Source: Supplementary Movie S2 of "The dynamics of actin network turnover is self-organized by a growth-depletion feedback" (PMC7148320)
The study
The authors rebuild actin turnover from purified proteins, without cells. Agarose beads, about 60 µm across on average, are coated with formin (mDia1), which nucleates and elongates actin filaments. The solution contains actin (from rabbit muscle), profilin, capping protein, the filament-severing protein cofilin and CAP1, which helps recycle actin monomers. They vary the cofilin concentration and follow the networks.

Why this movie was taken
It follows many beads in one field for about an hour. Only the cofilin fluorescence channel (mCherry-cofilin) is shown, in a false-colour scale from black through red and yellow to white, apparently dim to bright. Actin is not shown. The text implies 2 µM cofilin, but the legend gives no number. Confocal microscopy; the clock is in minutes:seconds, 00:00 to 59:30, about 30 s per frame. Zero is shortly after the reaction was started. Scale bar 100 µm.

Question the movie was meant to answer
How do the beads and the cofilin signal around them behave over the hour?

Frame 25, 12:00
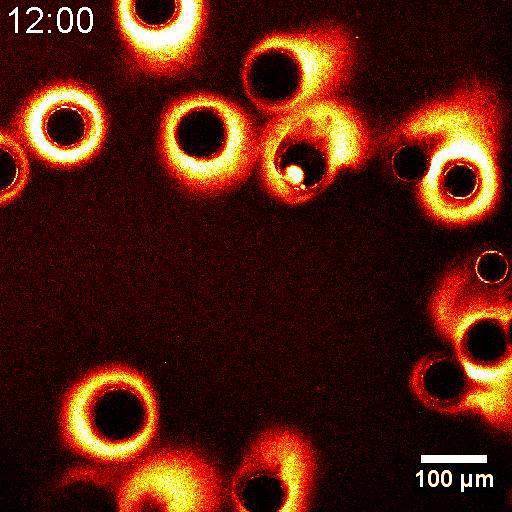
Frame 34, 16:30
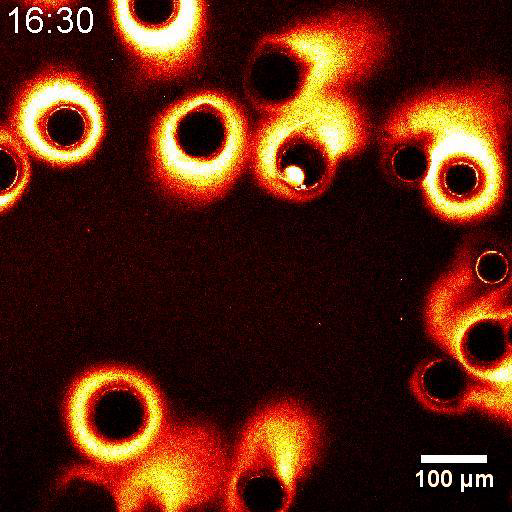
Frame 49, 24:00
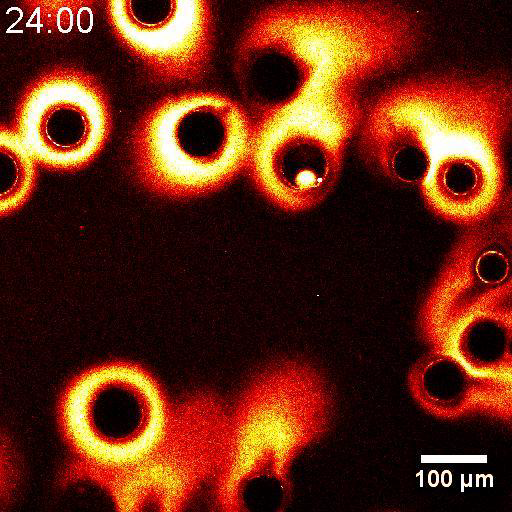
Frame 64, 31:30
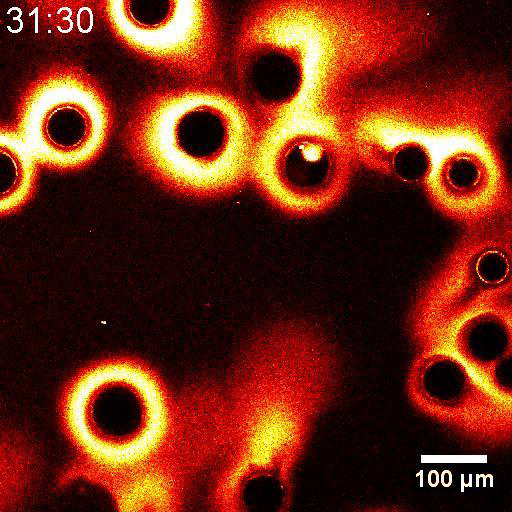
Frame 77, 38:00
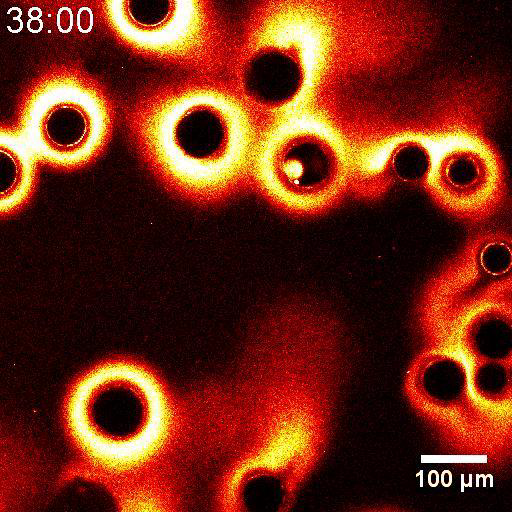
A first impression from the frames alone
Beads may start to spin when their coat becomes anchored to neighbouring network. Seen: the left-hand coat joins the edge bead's coat at about the time the coat stops and its bead starts (about 19:30). Haze from the bottom plume reaches the lower-left shell near that bead's start (about 18:30). The central-left coat broadly merges with neighbouring coats shortly before its bead starts (about 37:00). Inference: network contact pins the coat, so the same torque must turn the bead. This would explain the staggered starts without invoking release from the glass.

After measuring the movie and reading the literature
Some beads spin opposite to earlier coat turning
In one movie, the actin coats of five of seven spinning beads first turned one way and the beads later spun the other way, but touching a neighbour's coat did not predict when a bead began to spin.

The tests that would settle the cause could not be run: no bridge was cut, actin was not shown, the glass contact is out of view, and neither other movie has neighbouring beads. The one test of the contact idea that could be run came out against it.

The first reader proposed that beads begin to spin when their coats become anchored to neighbouring network. I unwrapped twelve beads. Seven spin, three on the right stay still throughout or until about 36 minutes, and two could not be followed. Starts run from about 9 to 40 minutes. The left bead goes from rest to about 30 degrees per minute within two minutes, near minute 20.

Before the start, the coat turns opposite to the later spin in five of seven beads, and a second method agrees in early sign. The edge bead is weakly consistent. The spot bead is mixed, with a stretch in the same sense as its later spin, and the left coat briefly reads the same sense at 13-17 minutes. The still rim and the turning coat are both directly measured only in the left bead and one right-hand bead. Coat turning did not pass a frame-shuffle test, which broad patterns defeat, so it rests on streaks in the kymographs. Relative speed is clearly alike before and after in two of five, and lower before in all five by the second method.

Contact does not explain the timing. The left-edge bridge forms at 10-12 minutes, with starts at 16.5 and about 19.5. Central-left meets its neighbour at 10-12 but starts near 38. The spot bead touches its neighbour from the beginning and starts at 22. The top-edge bead starts at about 9.5 with no contact in view until at least 18, though half of it is off-frame. Touching beads stay still. Over six beads contact time and onset are unrelated.

Order does not decide between anchoring and release either. Three of five coats slow first; two move until about the bead's start. A freed bead would itself slow the coat. Sharp starts with overshoot hint at stored strain, but strain was not measured. My preferred account, rising coat load until the bead breaks loose, is only a little likelier than release alone.

The paper reports spinning in one sentence and shows the spot bead of this movie from minute 30, after its start. The nearest other paper I opened concerns torque on single formin filaments. What remains new is the onset times and opposite coat motion in five of seven beads of one movie.

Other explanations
1. Bead freed from the glass, neighbour contact irrelevant (about 35%). For: abrupt starts; top-edge starts with no contact in view; rA, rC, rD touch networks yet do not spin (rC to about 36 min). A freed bead would itself slow the bulkier coat, so a simultaneous coat stop does not favour anchoring. Against: earlier coat slowing in 3 of 5.

2. Contact with a neighbour pins the coat and triggers spin (first reader; about 15%). For: left-edge bridge precedes two starts only 3 min apart, and the left coat's fast turning ends as it forms; central-left bridge brightens again near its start. Against: lags of about 5 to 30 min, no correlation in 6 beads, top-edge without visible contact, 3 touching beads that do not spin. An off-frame contact for top-edge cannot be excluded.

3. Drift or flow: under 2%; neighbours spin in opposite senses while others are still.

4. Fixed molecular handedness sets direction: under 10% as sole cause; 5 anticlockwise, 2 clockwise.

5. Apparent coat turning is a travelling pattern of growth or cofilin decoration, not material rotation: about 20%; only cofilin is imaged and the statistical null did not discriminate. The opposite spin in 5 of 7 argues against it.

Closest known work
Nearest opened: PMC7148320 (source). Same beads, bead spinning already reported. Left as new: bead-by-bead onset times and coat motion opposite to later bead spin in 5 of 7.
PMC5698482 (opened at passages): mDia1 elongation is suppressed when relative rotation of FH2 and filament is constrained. Same formin and torque; single filaments, no coat or spinning bead.
PMC6586355 (opened, keyword search only, no mention of rotation): formin and Arp2/3 networks on beads.
PMC3486854, PMC2738636, PMC6432717 (abstracts only): actin-driven ellipsoidal beads; elastic shell symmetry breaking; chiral swirling in cells. None describes a coat-to-bead handover.
Eight searches; subscription papers not searchable.

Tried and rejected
Contact time as predictor of onset: no relation, n=6. Frame-shuffle test of coat turning: did not discriminate. Flow speeds: low and poorly fitting in noisy stretches; used for sign only, though reported. Conserved relative speed as a general rule: clear in 2 of 5 only. Gear-like rule: left and edge counter-rotate, but central-left and spot share a coat and turn the same way. A check failed on array size and was rerun as a check. Gap signal is from false-colour values, so ordinal only.

